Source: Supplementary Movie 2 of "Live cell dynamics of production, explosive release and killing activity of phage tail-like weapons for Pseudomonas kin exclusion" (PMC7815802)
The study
The authors examine R-tailocins, contractile phage tail-like particles encoded in the genomes of plant-beneficial Pseudomonas bacteria, and their role in competition between closely related strains.

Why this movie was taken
It is one of several live recordings of tailocin production in Pseudomonas protegens CHA0. The sheath proteins of its two R-tailocins are tagged at their native chromosomal loci: tailocin #1 with mScarlet-I (magenta) and tailocin #2 with sfGFP (green). Cells were treated with mitomycin C, a DNA-damaging agent used to induce tailocins, and placed on an agarose patch also containing mitomycin C, at 22 °C. Imaging was phase contrast plus epifluorescence with a 100× objective, one image every 2 min. The printed clock gives time post induction, from 70 to 184 min. Scale bar 5 µm. The caption describes bright field, mCherry and GFP channels side by side, but the frames seen here show a single grey panel with green signal; whether magenta is included is unsure. White arrows are added by the authors.

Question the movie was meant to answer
When and where does tagged tailocin signal appear in induced cells, and what happens to the signal and the cells over time?

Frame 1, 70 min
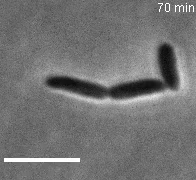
These *Pseudomonas protegens* cells carry two R-tailocin gene clusters, remnants of phage tails kept as weapons against closely related strains. Each particle is a rigid tube inside a contractile sheath, with a baseplate and fibres that bind a target cell; when the sheath contracts, it drives the tube through the target's envelope. Mitomycin C crosslinks DNA, and in *P. aeruginosa* the resulting RecA activation relieves repression of the related pyocin genes (PMC8609362). Tailocins have no secretion route, so in known systems a holin and endolysin break open the producer, which dies to release them. Because the sheath proteins are tagged at their native loci, mScarlet-I and sfGFP should report when tailocin #1 and tailocin #2 sheath accumulate and where they gather, while phase contrast reports whether each cell still holds its contents.

At 70 min after induction, all three cells are intact: they are uniformly phase-dark, smooth rods about 3–4 µm long, so the envelope still retains dense cytoplasm. Two meet end to end at a narrow junction and are probably sisters at or just after division. None shows detectable sheath signal from either tailocin. The damage response may already be under way, but tagged sheath has not built up enough to be seen here.

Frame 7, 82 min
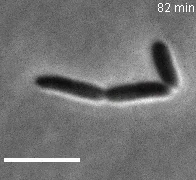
The two end-to-end cells are still growing despite the mitomycin C. Over 12 min each lengthens by roughly 0.4–0.5 µm, or 10–12%, steadily and without widening, so cell-wall synthesis and metabolism continue and probably still supply the protein synthesis that tailocin assembly needs. No new constriction appears at either midcell. In many bacteria the DNA-damage response blocks division while growth continues, but 12 min is too short to distinguish that block from ordinary growth between divisions.

The third cell barely lengthens and instead pivots, as the elongating neighbour's pole pushes past its base. Its slower growth could mean heavier DNA damage or simply cell-to-cell variation.

All three stay phase-dark and smooth-edged, so none has lost its cytoplasm. Neither tailocin sheath is bright enough to see here, yet production has begun in the growing pair: in the study's wider, brighter-displayed recording of the same cells (Supplementary Movie 3), tailocin #1 sheath emerges in both from about 78–80 min and faint tailocin #2 sheath beside their junction by about 82 min. The third cell shows neither.

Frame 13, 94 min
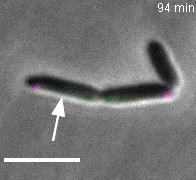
The two end-to-end cells are now accumulating both tailocin sheaths, gathering the brightest deposits at opposite ends. From about 88 min, tailocin #1 sheath brightens steadily as one compact focus near each cell's outer pole, while weaker, more diffuse tailocin #2 sheath, just perceptible from about 86–88 min, builds toward the shared junction. The focus probably contains many sheaths, since a single tailocin is far below the resolution limit. Both signals lie toward the lower cell edge, possibly a channel offset.

The division of the cell is one of concentration rather than exclusion: in the wider, brighter-displayed recording of these cells, dimmer tailocin #1 signal already extends through much of both. If these are sisters, tailocin #1 gathers at old poles and tailocin #2 near new ones. Nucleoid exclusion could push large assemblies poleward but would not alone explain the separation. Synthesis must precede visible signal, and different display ranges and fluorophore maturation prevent ranking which cluster switched on first.

Both producers still elongate, by roughly 6–11%, and stay phase-dark, so sheath accumulates before lysis. The third cell shows neither sheath, consistent with delayed or weaker induction.

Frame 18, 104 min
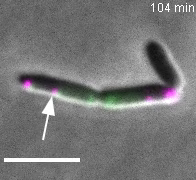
The two end-to-end cells are still making both sheaths, and each now gathers tailocin #1 at a second site. At about 98 min a faint mScarlet-I focus appears just outward of midcell in the arrowed cell, then strengthens through 104 min. A weaker one emerges in its neighbour about a third of the way in from the outer pole, shifting slightly between frames. Neither visibly splits from the polar focus, which keeps brightening, so local assembly or capture of dispersed sheaths is likelier than transfer of a large cluster. Sites at the pole and near midcell would fit nucleoid-free gaps, but DNA is unlabelled.

Tailocin #2 sheath also increases, spreading through the inner half of each cell while staying strongest near the junction. The diffuse part may be unassembled subunits or scattered particles.

The arrowed cell lengthens by roughly another 5%, and both producers remain phase-dark, so there is still no lysis. The third cell still lacks detectable sheath.

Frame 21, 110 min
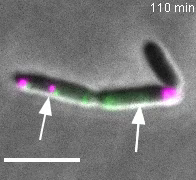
The producers' tailocin clusters are mobile, and new ones are still forming. In the cell next to the uninduced neighbour, the small inner tailocin #1 focus stays about 1.3–1.4 µm from the polar focus until 106 min, closes to roughly 0.9 µm by 108 min, and is no longer separate at 110 min, when the polar mass looks larger. It has most likely joined the polar cluster; dispersal or loss of focus would not explain the approach. Diffusion, perhaps biased by nucleoid exclusion, could bring it there without active transport. In its sister, the midcell focus brightens but stays separate.

Tailocin #2 is also condensing. The sister gains small sfGFP foci just inward of both tailocin #1 foci, and the newly arrowed site holds a faint one. My earlier opposite-ends pattern was therefore too strict, though channel offset makes side-by-side versus shared clusters uncertain.

Both producers remain phase-dark, so neither has lysed, and the third cell still shows no sheath.

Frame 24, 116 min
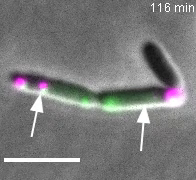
The producers' tailocin #1 clusters are still drawing together, and tailocin #2 sheath keeps building up. In the sister farther from the uninduced cell, the midcell focus stays about 1.9–2.0 µm from its polar focus until 112 min. It then closes to about 1.7 µm at 114 min and 1.5 µm at 116 min. Because the distance to the junction grows, cell elongation alone does not explain this. The adjacent sfGFP focus travels with it, so the two tailocins are probably neighbours or mixed in one cluster, although it becomes harder to resolve at 116 min.

Tailocin #2 foci beside the junction brighten, and weaker signal now fills much of both cells but thins toward the outer poles. Small soluble subunits should spread evenly within seconds, so this persistent asymmetry makes my earlier suggestion of free subunits less likely. Assembled, slowly diffusing particles fit better, perhaps hindered by the nucleoid.

Both producers remain phase-dark, so neither has lysed; the third cell still shows no sheath.

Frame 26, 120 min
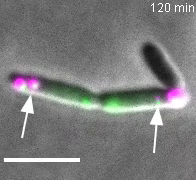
The producers are still gathering tailocin clusters toward their outer poles. In the sister farther from the uninduced cell, the inner tailocin #1 focus closes on the polar focus from about 1.5 µm at 116 min to 1.3 µm at 118 min and 0.9 µm at 120 min. The polar focus stays near its pole, so the inner cluster does the travelling, and the two have not merged. Its bright, overlapping sfGFP spot supports a mixed or adjoining cluster carried as one unit. Random diffusion could cover this distance, but repeated poleward gathering in both sisters favours a bias, perhaps nucleoid exclusion.

The other producer, which had absorbed its earlier focus, gains a faint tailocin #1 spot about 1.1–1.2 µm inward of the polar mass by 118 min. sfGFP lies just beside it at 120 min, so small clusters probably keep forming or being gathered.

Tailocin #2 foci remain beside the junction, apart from this poleward motion. All three cells stay phase-dark and unlysed, and the third still shows no sheath.

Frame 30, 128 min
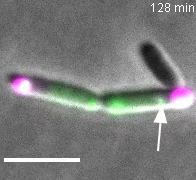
The sister farther from the uninduced cell completes the gathering of its tailocin #1 clusters. The incoming cluster is about 0.85–0.9 µm from the polar focus at 122 min, and by 124 min the two are no longer resolved. The joint mass does not come apart again and looks rounder by 128 min, so the particles probably stick together or are confined in one DNA-poor pocket at the pole. Strong overlap with sfGFP on its inward side indicates that tailocin #2 arrived with the cluster and has not spread evenly through it, though saturation hides the internal arrangement.

The other producer's small mixed spot persists 1.2–1.4 µm inward of its polar mass without closing on it, so poleward gathering is intermittent rather than steady transport. Tailocin #2 also stays concentrated beside the junction in both producers.

The sister with the merged cluster lengthens by only about 2–4% from 120 to 128 min. All three cells remain phase-dark and unlysed, and the third shows no sheath.

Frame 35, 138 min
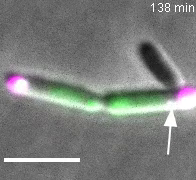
The producer touching the uninduced neighbour is adding tailocin #1 to its small inner cluster, which is now nearing the polar mass. The spot is faint and mostly sfGFP-labelled at 128–130 min, then brightens in both channels from 132 min. Its growth probably reflects capture of dispersed particles or local assembly, though a focus change could contribute. The cluster also moves about 0.6 µm outward along the cell. Roughly two-thirds of that keeps pace with the advancing pole; the rest narrows its gap to the mass's inner edge from about 0.6 to 0.3 µm. This weakens my view that it was not closing, but the two remain distinct.

Tailocin #2 keeps accumulating beside the junction in this cell and brightens in the inner half of its sister, whose merged polar mass stays together. Gathering by one pole has therefore not emptied the rest of either cell of tailocin #2.

The sister lengthens by about 5%. All three cells remain phase-dark and unlysed, and the third still shows no sheath.

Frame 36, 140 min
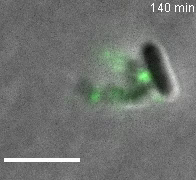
Both producers have lysed, releasing their tailocins abruptly: within 2 min two intact, phase-dark cells become a faint, crumpled remnant about 5 µm across. Losing rod shape as well as contents implies that the peptidoglycan wall failed and turgor burst the cells. That fits holin-endolysin lysis as in *P. aeruginosa*, where rods round up and explode through a pyocin-cluster endolysin (PMC4834629); neither protein is labelled here. Near-simultaneous bursting suggests that sisters share lysis timing. One burst triggering the other cannot be excluded, but in the wider recording (Supplementary Movie 3) another producer a few micrometres away burst at about 124–126 min without setting this pair off.

Tailocin #1's bright mScarlet-I clusters are gone because most of their contents dispersed: the wider, brighter-displayed recording shows a tailocin #1 haze reaching at least 6–8 µm around the burst at 140 min. This favours confinement over firm sticking as what held the clusters together. Some tailocin #2 remains with the debris as diffuse patches and compact foci, so part is probably trapped or aggregated.

The third cell is pivoted and shifted, but stays phase-dark and intact. An sfGFP focus lies against it, which shows proximity, not sheath contraction or killing; this strain resists its own tailocins (PMC9213528).

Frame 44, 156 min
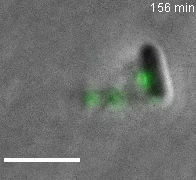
Release of the loose tailocins is quickly over, and what remains is trapped. The diffuse cloud of tailocin #2 beside the debris is gone by 142 min, as expected if unbound particles or sheath subunits diffused away or left focus. The cell remnants also lose much of their remaining phase contrast as cytoplasm clears. In contrast, two sfGFP patches in the debris and the brighter one against the third cell hold position through 156 min. Free particles should spread within minutes, so these are probably aggregated or tethered to envelope fragments or released DNA. They look broader than at 140 min, which could reflect loosening or defocus. No bright tailocin #1 clusters reappear, but a smaller share seems trapped as well: in the wider, brighter-displayed recording, mScarlet-I marks the debris and includes a patch beside it with little sfGFP, while the tailocin #1 haze has cleared by 142 min.

The third cell's lower end swings about half a micrometre into the debris, mostly by 142 min, so the sfGFP patch now overlaps its flank. The patch was outside at 140 min, so overlap does not indicate induction. This cell remains largely phase-dark without measurable elongation; its contacted half looks slightly paler, possibly from tilt, and shows no lysis.

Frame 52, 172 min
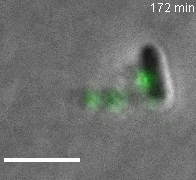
The system has settled: the remaining tailocin #2 stays immobilised in the lysis debris, and the surviving cell neither grows nor lyses. The two sfGFP patches in the remains and the brighter one overlapping the third cell's flank keep their places and widths, and by 172 min, 32 min after lysis was first seen, their summed signal is if anything about 10% higher than at 156 min. They do not keep spreading, so my earlier suggestion that they were loosening is less likely than defocus or a quick, one-time relaxation. The sheath protein is probably held in aggregates or on envelope or DNA remnants. Bright tailocin #1 clusters do not reappear.

The third cell stays phase-dark with no clear elongation. Its arrest cannot be blamed on the pair's released tailocins, because it was already barely growing before they burst; DNA damage or low metabolic activity is more plausible. Faint sfGFP at its lower pole strengthens by roughly 40% but stays far dimmer than the patches. It was already there in the fresh debris at 140 min and the nearby patches also gain a little, so slow capture of released sheath or a small focus change explains it at least as well as late induction.

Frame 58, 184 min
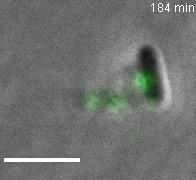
The system stays settled to the end of the movie: tailocin #2 remains immobilised where the producers burst, and the third cell survives without growing. The two sfGFP patches in the remains and the brighter one over the third cell's flank keep their spacing and approximate brightness, and the small joint shift of cell and patches is drift. Sheath still held in place 44 min after lysis was first seen favours stable aggregation or attachment to cell remnants over slow release, and indicates that the tagged protein is not being rapidly degraded. Bright tailocin #1 clusters do not reappear, although the wider, brighter-displayed recording still shows mScarlet-I in the same debris, so the trapping is not peculiar to tailocin #2.

The third cell remains phase-dark and rod-shaped, so its envelope has held despite the adjacent tailocin #2 material. That fits the known resistance of this strain to its own tailocins (PMC9213528), but does not test it, because these frames cannot show whether particles bound or fired. Without convincing sheath signal of its own, it probably never induced strongly, in keeping with the cell-to-cell variation reported for tailocin production in this species (PMC8609362); whether it is still viable is unknown.

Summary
*Pseudomonas protegens* CHA0 builds two phage-tail-like weapons and, as in related systems, releases them by dying. At 70 min after mitomycin C, three phase-dark cells showed no tagged sheath. From about 86–90 min at this display range, and from about 78–82 min in the study's wider, brighter-displayed recording of the same cells (Supplementary Movie 3), the two end-to-end cells, probably sisters, accumulated both sheaths while still elongating: tailocin #1 brightest as compact foci near their outer poles, tailocin #2 mainly toward their junction and inner halves. Further tailocin #1 foci appeared from about 98 min, later with tailocin #2 beside or within them. Inner clusters joined the polar ones by 110 min in one cell and by 124 min in the other, perhaps pushed by nucleoid exclusion, though DNA was unlabelled. Between 138 and 140 min both producers burst, probably through enzymatic wall breakdown. The bright tailocin #1 clusters dispersed, seen in the wider recording as a spreading haze, and a loose tailocin #2 cloud was gone by 142 min, but tailocin #2, with a smaller share of tailocin #1, stayed in or beside the debris to 184 min. The third cell barely grew, showed no convincing sheath of its own and remained unlysed.

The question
The movie answers this clearly for these two producers, but only partly for induced cells in general. Both sheaths became visible here at about 86–90 min, roughly 50 min before lysis, and production had begun at least 10 min earlier; tailocin #1 was brightest near the outer poles and tailocin #2 toward the junction (94 and 104 min frames). Clusters grew, moved toward the poles and joined (106–124 min), and both cells then burst (138 to 140 min). Most tailocin #1 left the burst site at lysis, whereas some tailocin #2 remained immobile to 184 min. The movie cannot show which gene cluster switched on first, whether the foci are complete particles, whether any fired, or why the third cell did not respond.

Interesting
First, the two tailocins concentrate in different regions of the same cell, with some mixed clusters and, at brighter display, dim tailocin #1 through much of both cells. This could reflect different assembly sites or particle properties. I am fairly confident of the pattern of concentration, less so of fine overlap given a possible channel offset. Swapping the fluorophores, correcting registration and staining DNA would test it.

Second, release is partial and uneven. Most tailocin #1 sprays several micrometres outward within 2 min, while compact tailocin #2 patches and a weaker tailocin #1 remainder stay put. Tailocin #1 may disperse more freely, or tailocin #2 may aggregate or bind debris. In another CHA0 producer of the study (Supplementary Movie 1), the cell first rounded up and tailocin #1 filled the sphere while tailocin #2 stayed in small foci, which suggests that confinement in the rod, not firm sticking, held the tailocin #1 clusters. Tag effects and display range could contribute. Swapped tags, DNase treatment and electron microscopy of lysates would help.

Third, the producers burst within the same 2 min interval, while their neighbour neither induced visibly nor lysed. Sisters may inherit lysis timing, or one burst may trigger the other; a nearby producer that burst at about 124–126 min in the wider recording did not set this pair off, which weakens simple triggering. With one pair, confidence is low. Faster imaging of many touching and separated sisters, plus holin or endolysin mutants and a RecA-response reporter, could distinguish these.

